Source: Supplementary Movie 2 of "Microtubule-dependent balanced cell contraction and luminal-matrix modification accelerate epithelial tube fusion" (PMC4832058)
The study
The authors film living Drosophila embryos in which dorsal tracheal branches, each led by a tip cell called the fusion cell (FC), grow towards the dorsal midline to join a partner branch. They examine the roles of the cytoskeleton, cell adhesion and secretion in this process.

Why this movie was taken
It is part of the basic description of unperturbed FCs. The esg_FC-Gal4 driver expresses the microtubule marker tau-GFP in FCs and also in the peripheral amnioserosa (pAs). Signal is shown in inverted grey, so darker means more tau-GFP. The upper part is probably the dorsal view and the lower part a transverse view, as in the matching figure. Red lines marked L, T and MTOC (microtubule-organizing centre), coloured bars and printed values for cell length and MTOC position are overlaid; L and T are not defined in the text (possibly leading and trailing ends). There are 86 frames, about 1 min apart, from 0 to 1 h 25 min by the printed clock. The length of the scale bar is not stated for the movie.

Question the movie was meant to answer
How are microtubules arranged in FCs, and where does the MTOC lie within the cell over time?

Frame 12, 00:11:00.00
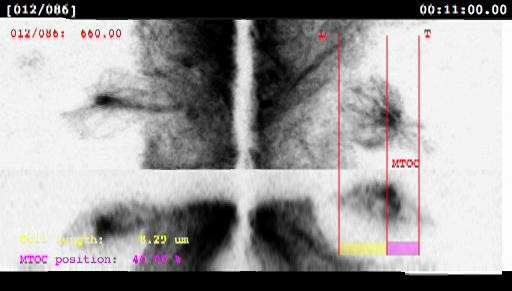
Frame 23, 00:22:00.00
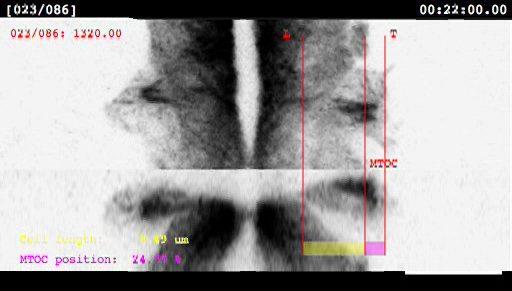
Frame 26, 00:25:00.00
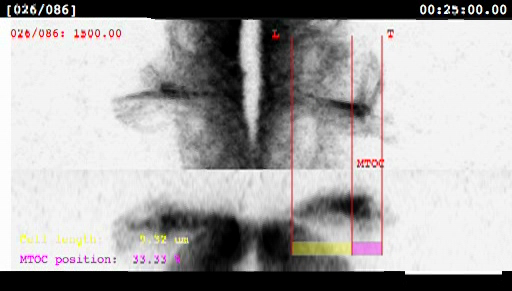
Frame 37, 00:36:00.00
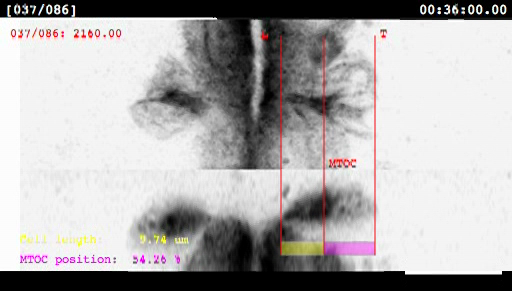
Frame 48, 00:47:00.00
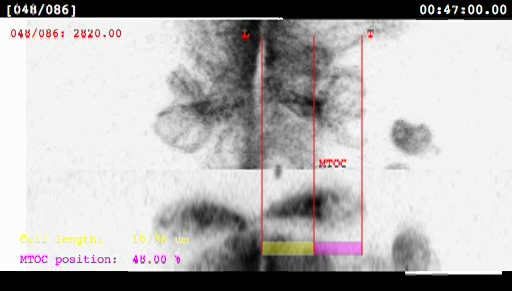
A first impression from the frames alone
The measured FC's MTOC crosses into the front half before the partners visibly meet. Seen: the printed position rises from about 33% to 54% while a gap remains between the fronts. The MTOC-T distance grows, and by frame 37 the dense focus itself has shifted and microtubules arch rearward. The first bridge appears only near frame 51. Inference: the first step may not need stable body contact; long-range cues, thin unlabelled protrusions, nuclear repositioning or the pAs substrate could trigger it. Some early swings probably reflect mark placement.

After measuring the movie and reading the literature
Tip cell's microtubule hub advances before partners meet
In one of two fly airway tip cells filmed, the bright hub of the microtubule skeleton moved from the rear to about the middle of the cell some 15 minutes before the partner cells' labelled bodies visibly joined; whether thin unlabelled protrusions were already touching could not be tested.

The tests that would decide the cause could not be run: this movie has no label for filopodia, the old junction, the centriole or the nucleus, and no cell without a partner. What follows is one cell of two, in one movie.

As a tracheal fusion cell crawls to the midline its microtubules fan forward from a hub at the rear. In the measured cell this hub reaches mid-cell before the partners' labelled bodies meet. Between frames 26 and 37 the MTOC mark advances about 2.9 um, both ends of the cell only about 1 um, and length hardly changes. The tau-GFP focus, found without the MTOC mark, rises by a similar 20 or so points, well above the 3-point frame noise. Four results weaken it. The rear mark leaves out faint microtubules early, so the start is nearer 35-43% than 20-30%. The crossing of 50% is slight and reverses at frames 48-52. The hub is a streak during the shift. The left cell does not hold its shift.

Is contact unnecessary? Joined, labelled cell bodies are not needed in this cell. Filopodial contact is untested here. The hubs are about 21 um apart at frame 24 and about 16 um at frames 32-37. In the one pair of Movie 3, faint actin signal spans the gap at 21-24 um and strengthens by 18-20 um. The paper's average for E-cadherin accumulation is 15.2 um. The shift thus falls where filopodia could be touching, slightly ahead of E-cadherin. A long-range cue is neither needed nor excluded.

What moves? The centriole marker of Fig. 4b stays about 0.2 from the old junction during fusion, which seems at odds with a hub at 50%. But that scale runs from junction to junction, whereas the movie measures from the rear of the cell body. In Movie 13 the old junction lies about half-way along the cell or more in 3 of 4 cells soon after contact, including both Spas cells; the control left cell, at 32-41%, does not. I infer that junction and hub advance together as the cell compacts, leaving lobes behind. That this happened before contact in this embryo was not seen.

The text places the movement at contact, but Fig. 1d shows the hub already forward at 0:30 with fronts apart. The finding is plotted, not discussed. Imaging junction, centriole and membrane together from 25 to 12 um separation in many pairs would settle it.

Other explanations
1. Centrosome truly leaves the rear junction after filopodial touch (about 20%). For: timing, authors' wording. Against: PACT stays proximal in Fig. 4b, though its exact stage is not given.
2. Contact-independent cue: midline, epidermis, pAs or developmental timing (about 12%). For: focus starts forward at about 20 um, above the 15.2 um average. Against: FC already overlies pAs at frame 20, before the main shift. No partnerless FC was filmed, so not excluded.
3. Mainly measurement (about 13%): T excludes the rear tail early, focus is streaked, left cell does not repeat. Against: about 20 points of rise remain with an automatic rear edge.
Nuclear repositioning: hollow lobes behind the focus suggest the nucleus is there, but there is no nuclear label; not separable from the best explanation.

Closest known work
Nearest, opened: PMC4832058 (source). Same movement, attributed to contact; its Fig. 1d 0:30 panel already shows the early displacement. Left as new: only the remark that the shift starts before labelled bodies join, in 1 of 2 cells. PMC7661041, opened at passages: centrosomes and microtubules in tracheal terminal cells; cites Lee and Kolodziej 2002 on Shot at FC contacts; nothing on FC MTOC timing. Abstract openings only: PMC8873515 and PMC3708132 (centrosome moves to the immune synapse after contact or receptor triggering); PMC9179490 (rearward centrosome in migrating Dictyostelium, like the early frames only).

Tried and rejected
First line and bar detectors missed most frames; replaced in a check. Automatic line reading in Movie 13 failed in most frames, so lines were read from the axes by eye; several dorsal and left edges leaked into neighbouring label and are not used. Left FC as within-movie repeat: not clean. Movie 11: 7 min, no partner approach. Movie 3: no MTOC percentage possible because btl labels stalk and terminal cells too, and its brightest tau focus jitters by up to about 2 um. Movie 1: actin only. Seven searches gave no paper on FC MTOC timing before contact; the search covers titles and abstracts of open papers only.

